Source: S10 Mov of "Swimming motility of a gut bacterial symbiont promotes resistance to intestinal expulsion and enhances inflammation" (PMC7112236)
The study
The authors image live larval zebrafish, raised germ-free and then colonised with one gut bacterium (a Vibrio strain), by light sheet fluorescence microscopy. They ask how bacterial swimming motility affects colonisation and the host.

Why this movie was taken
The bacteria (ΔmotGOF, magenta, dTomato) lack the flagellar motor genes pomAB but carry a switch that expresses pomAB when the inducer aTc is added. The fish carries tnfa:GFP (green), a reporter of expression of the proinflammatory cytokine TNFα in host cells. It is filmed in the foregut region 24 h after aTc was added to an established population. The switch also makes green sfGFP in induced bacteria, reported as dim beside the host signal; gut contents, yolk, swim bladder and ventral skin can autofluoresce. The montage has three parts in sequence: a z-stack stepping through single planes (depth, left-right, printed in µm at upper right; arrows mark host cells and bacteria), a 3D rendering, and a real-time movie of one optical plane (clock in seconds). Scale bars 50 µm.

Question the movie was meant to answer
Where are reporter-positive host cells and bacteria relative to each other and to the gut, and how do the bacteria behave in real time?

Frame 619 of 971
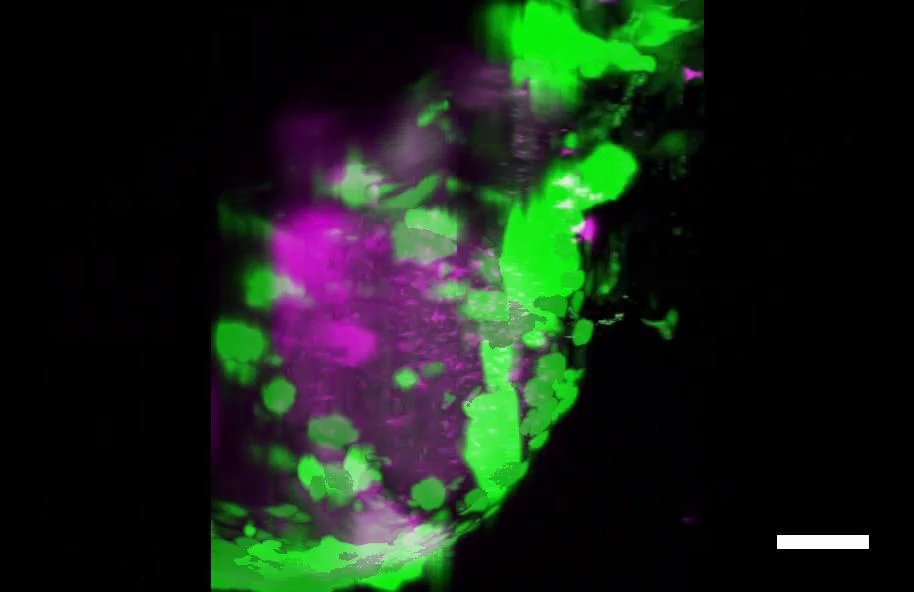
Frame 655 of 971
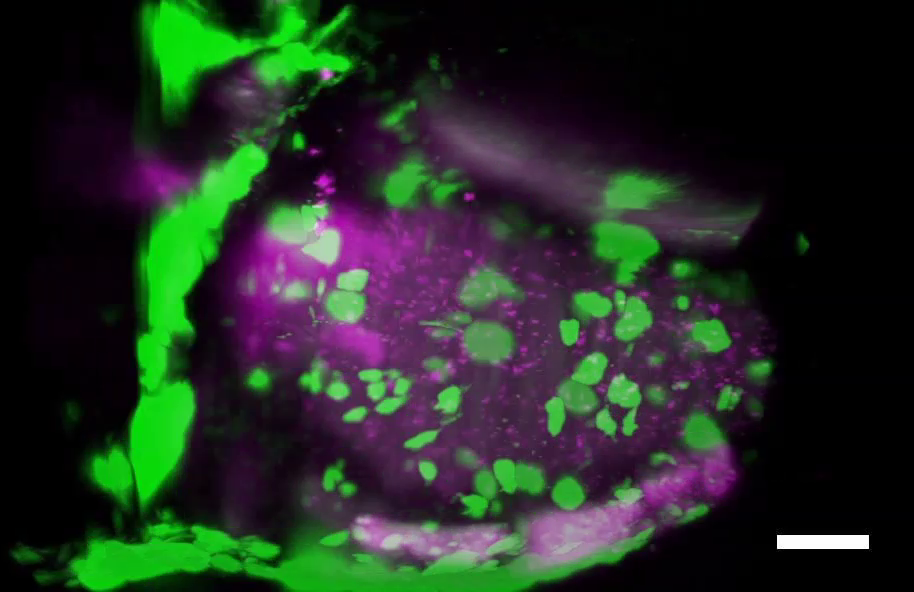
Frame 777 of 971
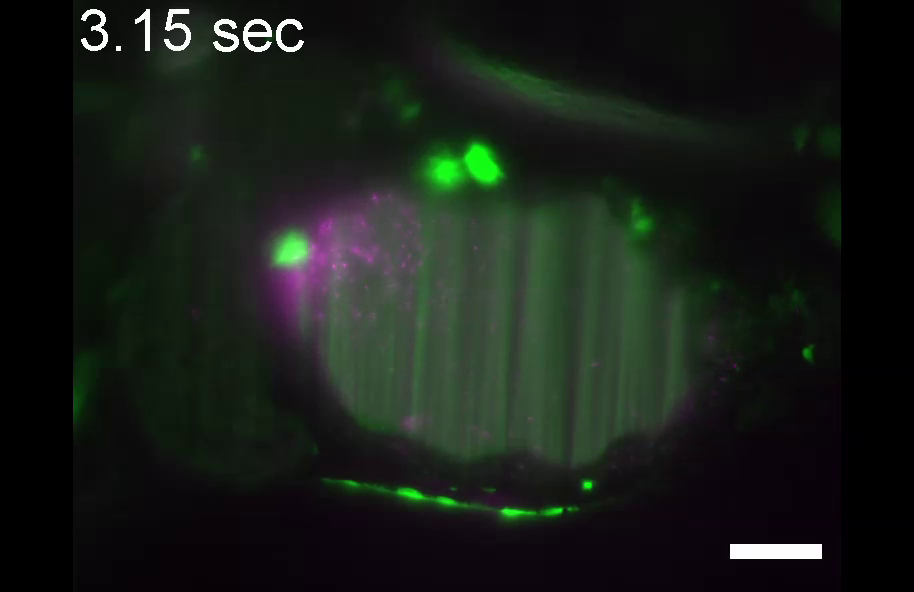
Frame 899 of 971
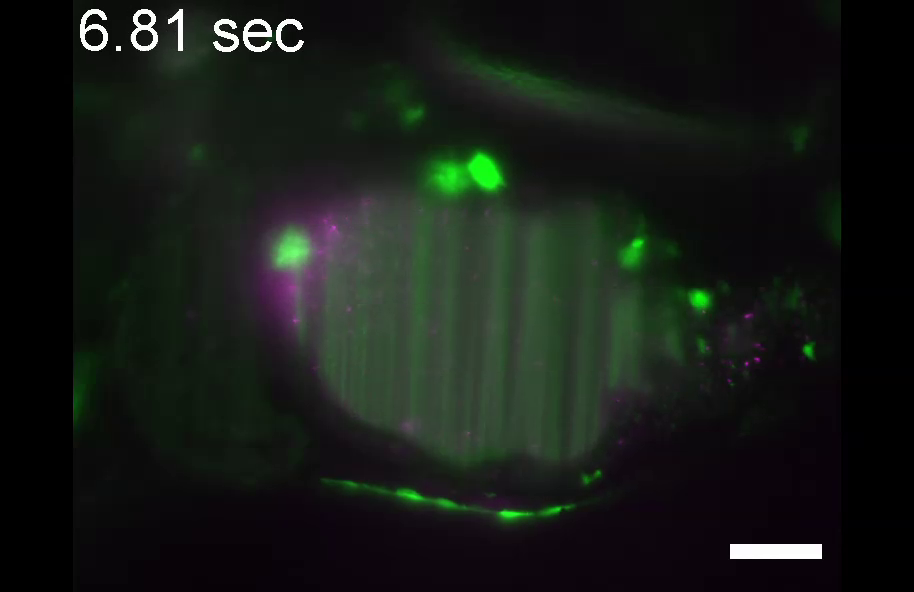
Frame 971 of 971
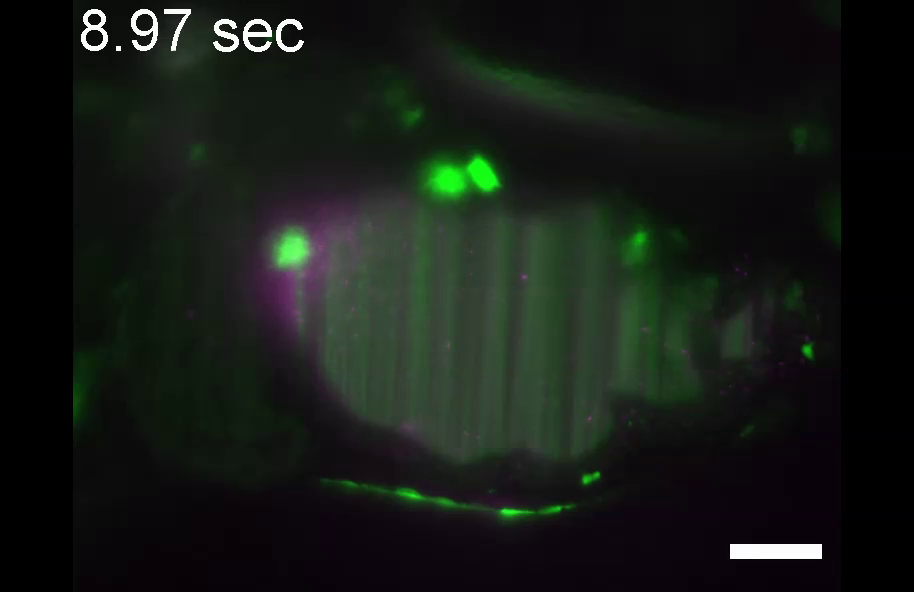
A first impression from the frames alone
The seconds-long gut movement may be an out-of-plane excursion reaching dorsal, ventral and anterior tissue, not only the posterior end. The notes treat the dorsal and anterior host cells as still, but the sheets suggest otherwise. Both cells of the dorsal pair are bright at 0.63-1.47 s. The more anterior one looks dimmer and softer at about 4-7 s and partly recovers by 8.97 s, in step with the posterior draw-back and return. Over the same interval the anterior host cell becomes rounder and more mixed in signal, and a spot at the posterior end of the ventral layer brightens and then fades. GFP cannot change this fast, so focus must be changing. A wider peristaltic or body movement would carry tnfa-positive cells together with lumen contents, and would offer another explanation for the bacterial thinning.

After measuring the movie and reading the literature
Gut contraction probably moves reporter cells through focus
During one nine-second gut movement in one fish larva, four of six glowing immune-reporter spots beside the gut faded or brightened far more than still tissue did and cells shifted by a few micrometres, probably because the moving gut carried them through the thin imaged plane.

What is missing comes first. There is no gut-wall or muscle label, no fast volume and no arrested gut, and there is one event in one fish. That a contraction carried cells through the imaged plane is therefore an inference.

What is seen is clear for most, not all, cells. Six tnfa-positive cells or spots beside the gut were tested against 37 tiles of still tissue with one statistic. Four of six exceed every tile on both measures: the anterior cell of the dorsal pair, the ventral spot and two posterior cells. The dorsal anterior cell loses 41% of its displayed signal by 5.6 s and regains about half the loss. One posterior cell appears and is gone again.

Two of six fail. The posterior dorsal cell shows no dip, although it moves about 5.5 um and does not return. The anterior host cell loses three quarters of its brightest pixels and regains nearly all, but does not pass the tile test. The reach to anterior tissue is thus weak. The ventral layer bows by 2.7 um but its signal does not reverse.

This is not drift: reference tissue moves at most 0.4 px. Shadowing by the light sheet does not explain the dorsal cell, whose column changes by under 1%, but could add to the late dimming of the ventral spot, and the control failed for the anterior cell. Stack objects have a median depth of 8 um, range 2-24, so a shift of a few to about 10 um would suffice. That is inferred.

The responses are staggered from 4.5 to 7.4 s rather than shared. One plane cannot separate a wave from different starting depths. Bacterial thinning starts before the cells move and does not recover, so this movement is not its sole cause.

Gut deformation beside a stable reference is clear in two of seven other real-time clips, ambiguous in two, nearly absent in one and uninformative in two. Reporter-cell movement cannot be tested elsewhere.

Figures 3, 5, 6 and 7 and the passages found do not report it. Gut waves and tissue displacement in this host were measured by the same group. What remains is modest: reporter cells probably move with the gut, so single-plane counts should be checked for contraction phase.

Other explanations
Stage or whole-body drift 0.03: references move <=0.4 px and objects move differently.
Light-sheet shadowing 0.10: lumen stripe pattern does change (r falls to 0.64). Column test: under the dorsal anterior cell +0.7% while the cell changes -30%; ventral spot +61% with column -4%; cell A +21% with column -7%; these do not match in sign or size. But the test failed as a control for the anterior cell (column +15%, box includes a moving lumen edge), was not possible for cell B, and the column over the ventral spot is lowest (-8%) when the spot is also lowest (7-8 s), so shadowing may add to its late dimming.
Movement imposed from outside the gut (body muscle, heart, neighbouring organs) 0.10: cannot be excluded from one plane; no test run.
Active cell migration or GFP change 0.02: reversal within seconds.
Bleaching: real but smooth (mid-lumen green 84 -> 70); cannot restore signal.
Bacterial thinning: bleaching, swimming and defocus unresolved; spots fall -84% here versus -28% in S6 and -6% in S7; posterior spots rise 3-4 -> 18 at 6.6 s.

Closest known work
Nearest opened: PMC4961409 (keyword passages), same group: peristaltic waves along the larval zebrafish gut, intestinal tissue displacement measured by DIC, motile Vibrio little disturbed. Same: seconds-scale gut movement with Vibrio. Left as new: tnfa-positive cells beside the foregut changing signal and position during one such movement. PMC11708011 (keyword passages): contraction amplitude and tnfa/macrophage imaging with Vibrio, not combined in the passages read. PMC8821699 (keyword passages): gut waves by Ca2+ and bright field, no immune cells. PMC5910850 is not in the open collection and could not be checked.

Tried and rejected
Shared single time course. Global drift. Shadowing as sole cause for the dorsal anterior cell. Contraction as sole cause of bacterial thinning. Withdrawn from my first report: 'mostly 16-24 um' cell depth (held planes); '4 of 5 sequences' (now 2 of 7 clear); reference limit 0.3 px (upper-left reaches 0.4). First bleach correction used the lumen as reference and static tiles then departed by up to 0.13, so it was repeated with each trace as its own reference. S7 area measure saturated. A check failed on a keyword and was rerun as a check.

